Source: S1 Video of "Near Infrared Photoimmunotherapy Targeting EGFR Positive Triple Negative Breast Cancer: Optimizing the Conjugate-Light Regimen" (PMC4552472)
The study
The authors test near infrared photoimmunotherapy (NIR-PIT), in which an antibody coupled to a light-activated dye is bound to cells that are then exposed to near infrared light. The conjugate is cetuximab (anti-EGFR) with the dye IR700. It is tested on two human triple-negative breast cancer lines, MDAMB231 (moderate EGFR) and MDAMB468 (high EGFR), in culture and as tumours in mice.

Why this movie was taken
It is part of the in vitro comparison of the two lines; this one shows MDAMB231. Cells were grown on cover-glass-bottomed dishes, incubated with cetuximab-IR700 (10 µg/ml, 6 h, 37°C), washed, and given 2 J/cm² of NIR light at the start. The movie is a single panel, a grey transmitted-light view with a relief (DIC-like) appearance; no fluorescence colour is visible in the frames supplied. No clock or scale bar is visible in those frames, and the frame interval is not stated. Many frames in the file are repeats.

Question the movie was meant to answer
Does the appearance of MDAMB231 cells carrying the conjugate change after NIR light, and if so how, how soon, and in how many cells?

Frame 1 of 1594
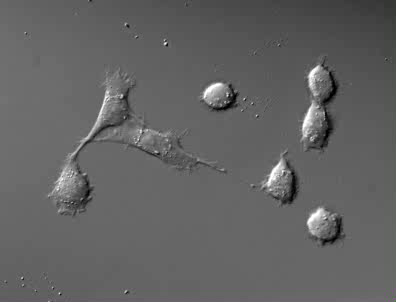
These eight or so MDAMB231 cells are mesenchymal-like breast cancer cells that crawl singly, their shape set by actin-driven protrusion, adhesion to the glass and contractility. Their plasma membrane holds water and ions in balance through pumps and channels, and it also carries EGFR, the receptor cetuximab binds. After six hours at 37°C, the conjugate probably sits both on the surface and, through receptor internalisation, in endosomes and lysosomes; transmitted light cannot show which. In other NIR-PIT work, exciting membrane-bound IR700 damages the membrane, so that water enters and cells swell, bleb and burst. The experiment asks whether this line's moderate EGFR level delivers enough damage for that.

At this moment the cells look intact. Three on one side are spread or drawn out, with a ruffled, spiky front and long tapering processes that show working adhesion and cytoskeletal tension. The others are more compact and thicker, including two joined at a narrow waist, possibly recently divided daughters, though simple contact would look the same. Fine filopodia or retraction fibres fringe nearly every cell, and no large clear blebs appear. The rounded cells mean that rounding alone cannot later be counted as a response to light.

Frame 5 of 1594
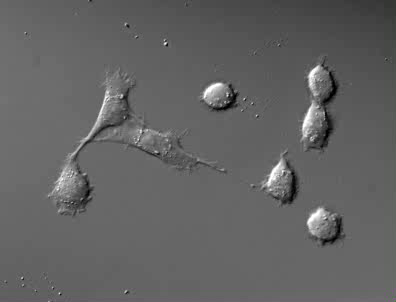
The cells have not visibly changed: the spread cells keep their long processes, spiky margins and the granules around the nucleus, the compact cells keep their outlines and fringe of fine projections, and no cell has swollen or blebbed. Even the filopodia, which in living cells usually extend and retract within tens of seconds, hold the same positions, so these frames are probably repeats of one exposure, or span too little time for the cells to move.

The stillness therefore says nothing about whether MDAMB231 cells resist the light. Any damage already done to their membranes by excited IR700 would need time to show as shape change, because water has to follow ions in before a cell visibly swells. This stays the baseline for judging each cell later.

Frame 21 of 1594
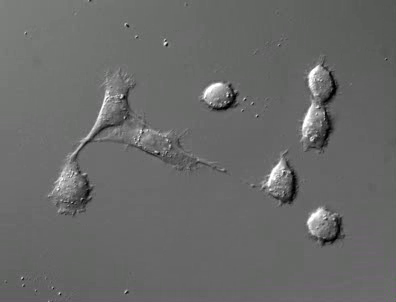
The MDAMB231 cells still hold their volume and their grip on the glass, with no response to light that I can identify. The spread cells keep their tapering processes and spiky margins, the joined pair keeps its narrow waist, and the compact cells have neither enlarged nor put out blebs. The granules around the nucleus of the elongated cell and the lower fringe of the pear-shaped cell look slightly different. That could be ordinary vesicle traffic and edge ruffling, but compression alters detail this fine, so I would not count it as motility.

Intact outlines mean that no cell has yet taken up enough water to change shape visibly. They do not show that the membranes are undamaged, because a small ion leak could still be offset by the pumps, or be too recent for swelling to show. With the frame interval unknown and many frames repeated, this cannot yet be read as a delay or as resistance.

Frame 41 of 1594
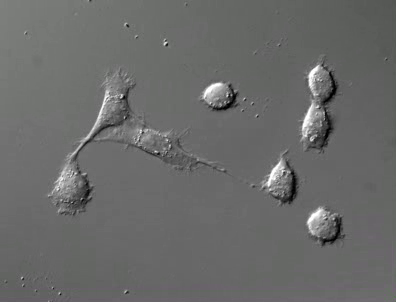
The MDAMB231 cells are still holding their volume, shape and attachment: the spread cells stay under tension along their tapering processes, the joined pair keeps its waist, and no compact cell has enlarged. If IR700 has injured their membranes, the injury has not yet led to visible swelling.

A very thin thread can now be followed from the tip of the elongated cell's process to the side projection of the pear-shaped cell, where only broken traces showed before. Compression probably hid it earlier, so I would not call it new growth. It could be a retraction fibre left as one cell moved away, or a membrane tether between the two; whether their cytoplasm is continuous cannot be seen.

Beside the lower edge of the round cell there is a faint ring, hinted at in the earlier frame too. It could be a small, pale bleb, but it has not clearly grown, so I would not count it as a light response yet.

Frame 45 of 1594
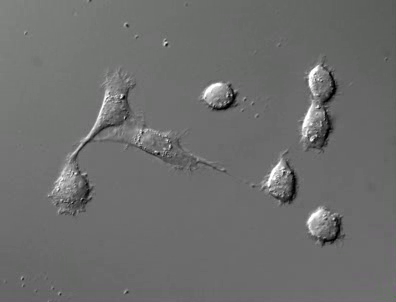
The MDAMB231 cells have not visibly changed. The elongated cell keeps its process and its ring of granules around the nucleus, the joined pair keeps its waist, and the compact cells keep their size and their fringe of projections. No cell has lost its attachment or put out a clear bleb, so there is still no sign of the water uptake expected if IR700 had badly breached the membrane.

The thread toward the pear-shaped cell is still in place but fainter, along with other fine detail across the field, which fits compression better than thinning or retraction. The faint ring beside the lower round cell has not enlarged. A bleb driven by membrane injury would probably grow, so this slightly weakens that reading, although the real time between these frames is unknown and may be very short.

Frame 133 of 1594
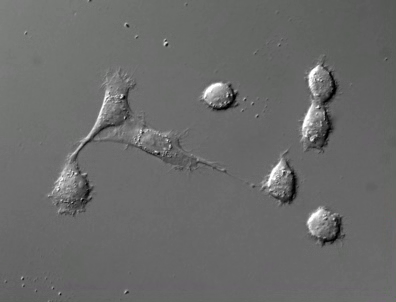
The MDAMB231 cells still hold their volume and adhesions, with no swelling, clear blebbing or detachment. The thread to the pear-shaped cell is clear again, without having shifted or slackened, so its earlier fading was compression, and the tether or retraction fibre stayed in place throughout. Beside the lower round cell no enlarging bleb has appeared, which further weakens the idea that the faint ring there was an early response to light.

The one place that may be changing is the oval cell's margin facing the scattered particles, where a thin spur looks slightly fuller than before. A spur that fills out could be membrane beginning to lift off its actin cortex, but it is still too small to call a bleb. Elsewhere the filopodia, and the granules around the elongated cell's nucleus, keep their arrangement, so little real time may have passed. This stays close to the baseline, and says nothing yet about whether this line's moderate EGFR carries enough IR700 to breach the membrane.

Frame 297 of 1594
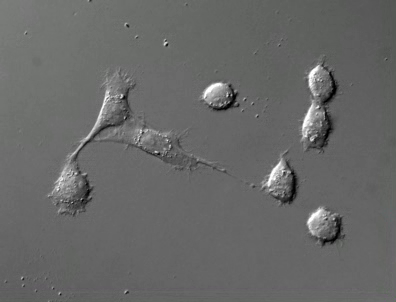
The oval MDAMB231 cell has begun to bleb: on its side facing the scattered particles, the thin spur has filled out into a small, smooth, rounded knob. The change runs steadily through the interval, so it is real growth and not a change in sharpness. The membrane there has probably lifted off its actin cortex and filled with fluid under the cell's internal pressure. IR700 damage could cause that by weakening the attachment or letting in ions and water, but a loosely spread, untreated cell can bleb in the same way.

The other cells show no comparable change. The spread cells keep their tapering processes and spiky fronts, so adhesion and cortical tension persist; the joined pair keeps its waist, and the tether to the pear-shaped cell remains in place. The growing knob also shows that real time is passing, so this is no longer one repeated exposure. The steadiness of the neighbours is therefore modest evidence that they have not yet taken in much water.

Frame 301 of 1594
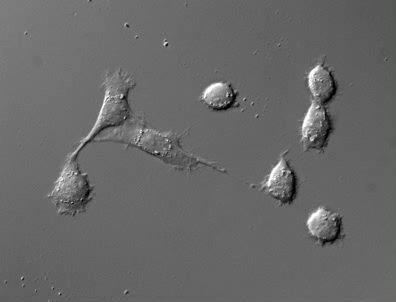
The MDAMB231 cells have not visibly changed: the pear-shaped cell keeps its pointed tip and fringe, the lower partner of the joined pair keeps its waist, its trailing skirt and the bright folded structure near its base, and the round cell keeps its outline. No cell has swollen or let go of the glass, so volume control and adhesion still appear intact at this resolution. The small bleb beside the oval cell is still out. Four frames are too few to show whether it is still growing, because it took well over a hundred frames to form.

The tip of the elongated cell's process and some granules look crisper, but the whole field sharpened together, so this is image quality and not vesicle traffic or edge remodelling. The tether to the pear-shaped cell also keeps its course. This stillness cannot distinguish cells that tolerate the IR700 dose from cells whose injury has not yet drawn in enough water to show.

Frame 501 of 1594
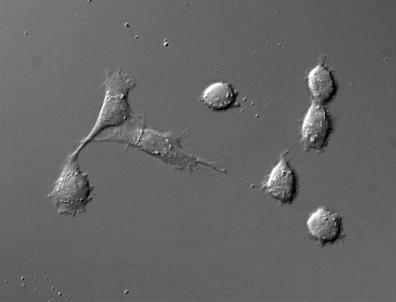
The oval MDAMB231 cell's first bleb, on the side facing the scattered particles, has grown further into a rounded, smooth swelling on a short neck, and its growth is slowing. Blebs usually stop expanding when pressure inside falls or when new actin cortex begins to form beneath the membrane; the frames cannot show which. The bleb is small compared with the cell, so little water need have entered to fill it.

The other cells keep their outlines and their grip on the glass. The joined pair keeps its waist, and the lower partner keeps its skirt. The pear-shaped cell keeps its bent tip and the tether toward the elongated cell. Filopodia also mostly keep their places while the bleb grows. After NIR-PIT in other cells, filopodia can disappear quickly (PMC5732807), so their persistence here fits mild injury or an early stage. One slowly forming bleb in one cell does not show that light caused it, and a small ion leak in the others remains possible.

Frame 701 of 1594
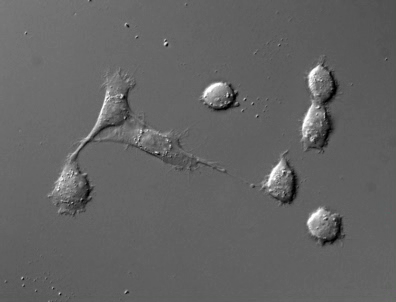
The oval MDAMB231 cell is starting a second site of blebbing: a small bump has appeared on its margin away from the scattered particles. The first bleb is still out but has stopped growing and is beginning to draw back. Where one bleb stalls as another starts, pressure may be shifting between weak patches of cortex, or new actin may be forming under the first; neither is visible in unlabelled cells.

The other cells keep their volume closely, their outlines and their grip on the glass, and none has blebbed or burst. The thread between the elongated and pear-shaped cells keeps its course, and the bead at its pear-cell end has not clearly grown or moved. If this is a membrane tube, it would probably be an early place to see injury, because so thin a tube holds little volume for its surface and tends to bead or break when water enters or tension changes. It has not visibly done so. The oval cell remains the only one with a clear change, so moderate EGFR may be sparing the rest, or they may be slower to show injury.

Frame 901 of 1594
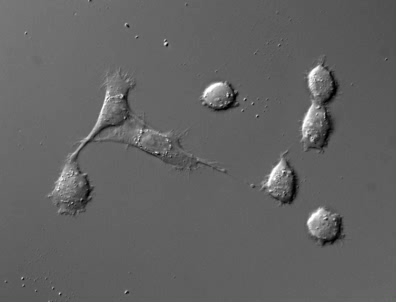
The oval MDAMB231 cell now carries a round, smooth bead on its margin away from the scattered particles, grown from the earlier bump. The first bleb, facing the particles, is shrinking. In ordinary blebbing a cortex re-forms inside the bleb and myosin pulls it back (PMC4632591), so this retraction suggests that the cell probably still has working actin and enough ATP to use it. Leakage or loss of pressure could also deflate a bleb.

Subtler changes appear elsewhere. The upper cell of the joined pair looks a few per cent broader, which could be slight swelling or rounding up, and in its lower partner the bright folded structure has closed into a small ring. The elongated cell keeps its granules around a clearly outlined nucleus, and the spread cells keep their spiky fronts. The thread to the pear-shaped cell is fainter, but its bead has stayed in place and neither neighbour has recoiled, so compression explains that better than a severed tether. The cells are changing slowly, with no burst, and no minutes can be given.

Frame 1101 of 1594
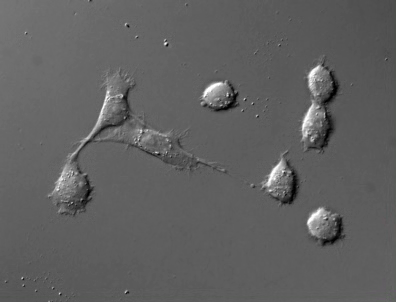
The oval MDAMB231 cell's second bleb, on the side away from the scattered particles, has grown into a distinct smooth bead, while the first one, facing the particles, has collapsed to a low, wispy remnant. At the lower edge between them the margin is just beginning to push out. The cell is therefore blebbing at a changing set of sites, with at least one bleb reversed. That fits local weakening of the membrane's attachment to its cortex better than a cell rapidly filling with water.

The thread from the elongated cell to the pear-shaped cell is distinct again along the same straight course, with its bead in place, so its fading was compression and the tether has not broken. The upper cell of the joined pair remains slightly broader than at the start, and its partner does not, but neither has blebbed. Filopodia on the other cells mostly hold their places. IR700 injury remains a possible cause, although ordinary blebbing of a poorly spread cell would look much the same.

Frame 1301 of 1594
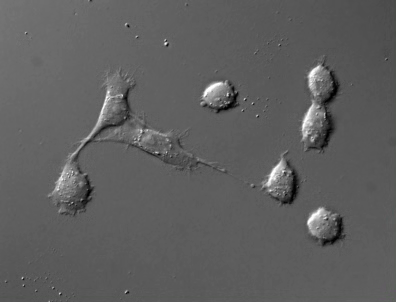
The oval MDAMB231 cell is now putting out a third bleb, at its lower edge, where the margin has pushed out steadily into a small rounded knob. The bead on the side away from the scattered particles has reached its full size and stopped growing, and the first bleb, facing the particles, stays collapsed. Slow membrane injury by excited IR700 could keep freeing patches of membrane from the actin cortex or let in a little water. Ordinary blebbing of a loosely attached cell would look much the same.

The oval cell body is at most slightly wider, and it has not ruptured. The upper cell of the joined pair has broadened slightly again, with a deeper edge shading that suggests a thicker, rounder cell, while its partner keeps its width. These are small changes, near the limit set by edge sharpness. The pear-shaped cell and its beaded tether look much as before.

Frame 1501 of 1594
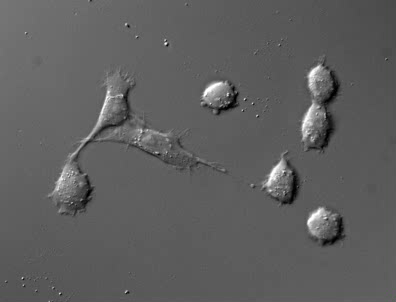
The oval MDAMB231 cell is now blebbing more clearly: the knob at its lower edge has grown steadily into a round, smooth bulge, about a fifth of the cell's width, and has not retracted. The bead on the side away from the scattered particles persists but has begun to settle back slightly. Membrane at the lower edge has probably come loose from its actin cortex and filled with fluid under the cell's internal pressure. IR700 injury could cause this by weakening that attachment or letting in ions and water, but an untreated, loosely attached cell can bleb too. Ordinary blebs usually expand for 10 to 30 seconds and retract over a minute or two (PMC4632591), so slow growth would favour injury only if the elapsed time were known.

The oval cell body has not clearly swollen. The upper joined cell is still slightly broader than at the start, while its partner and the spread cells keep their outlines. Clear blebbing is therefore still confined to one cell.

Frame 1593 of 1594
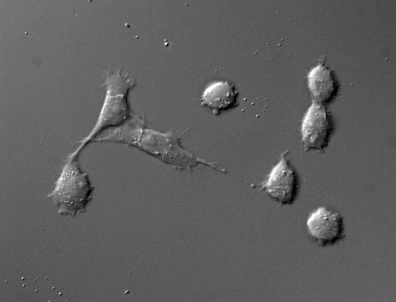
The bleb on the lower edge of the oval MDAMB231 cell is still out and is now slightly larger and rounder, a smooth, pale bulge set off from the cell body. The membrane there has probably stayed separated from its actin cortex, with fluid entering faster than new cortex can form and pull it back. Injury by excited IR700 would explain that, but so would a slow ordinary bleb, since the elapsed time is unknown. The bead on the side away from the scattered particles has drawn back a little, so the cell's blebs still differ in fate.

The oval cell body and the upper cell of the joined pair are now roughly a tenth wider than near the start, which could be slight swelling or rounding; blurred edges make this less certain than the bleb. The lower partner keeps its width, and the thread to the pear-shaped cell stays in place with its bead. By the end, one cell of eight has clearly blebbed and none has burst or detached. That fits limited or early damage at moderate EGFR, but without a clock, an untreated control or a death marker it cannot show that the others survived.

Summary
MDAMB231 cells hold their shape through actin, adhesion to the glass and ion pumping across the plasma membrane. In other NIR-PIT work, excited IR700 injures that membrane, so cells swell, bleb and burst (PMC5732807). Only frame numbers give timing here, but the cells change slowly and steadily through most of the file. The oval cell blebbed at three sites in turn. On the side facing the scattered particles, a spur filled into a bleb between about frames 133 and 300, peaked near 500 and had collapsed by about 1100. A second, on the opposite side, began at about 500 to 600, was round by 901, peaked near 1200 and then settled back slightly. A third, at the lower edge, began to push out around 1100 and was still growing at 1593. Its membrane had probably come loose from the actin cortex and filled with fluid. The oval cell body and the upper cell of the joined pair also became roughly a tenth wider, while the lower partner did not; this is less certain than the blebs. No cell visibly burst or detached.

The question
The movie answers it partly. Appearance does change, clearly in one of eight cells and subtly in one or two others. The first bleb appeared within the first fifth of the file, so the response is limited but not confined to the end. The companion movie of the high-EGFR line MDAMB468, with the same light dose and the same number of frames, is very different: the first blebs appear by about frames 150 to 200, and by the end 11 or 12 of 13 cells carry them, many large. This also shows that such blebs would have been seen here if present. The contrast fits more damage with more EGFR, but the lines differ in other ways and the two frame intervals are not stated. "How soon" cannot be given in minutes. Without an untreated control, the blebs cannot be assigned to light, and without a death marker, intact outlines do not prove survival.

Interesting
First, the oval cell's first bleb retracted while others grew. In ordinary blebs a new cortex forms and is pulled back over a minute or two (PMC4632591), so this cell may still have had working actin and ATP, and mild injury may be repairable. Confidence is moderate for the retraction and low for the cause. Image LifeAct with a membrane-impermeant dye, with and without light.

Second, the responder was compact and barely spread. Loosely attached cells may bleb more readily, or this one may have bound more conjugate. Confidence is low, from one cell. Measure IR700 fluorescence and spread area per cell before light, then score blebbing in many cells, including unlit controls.

Third, filopodia mostly kept their positions while blebs grew and shrank, and a thread between the elongated and pear-shaped cells stayed in place with its bead. Because real time passed, actin dynamics may have been slowed, although the interval may be short. The thread could be a retraction fibre or a membrane nanotube. I am confident that it persists, but not what it is. Time-stamped actin and membrane imaging, with dye transfer between the two cells, would decide.

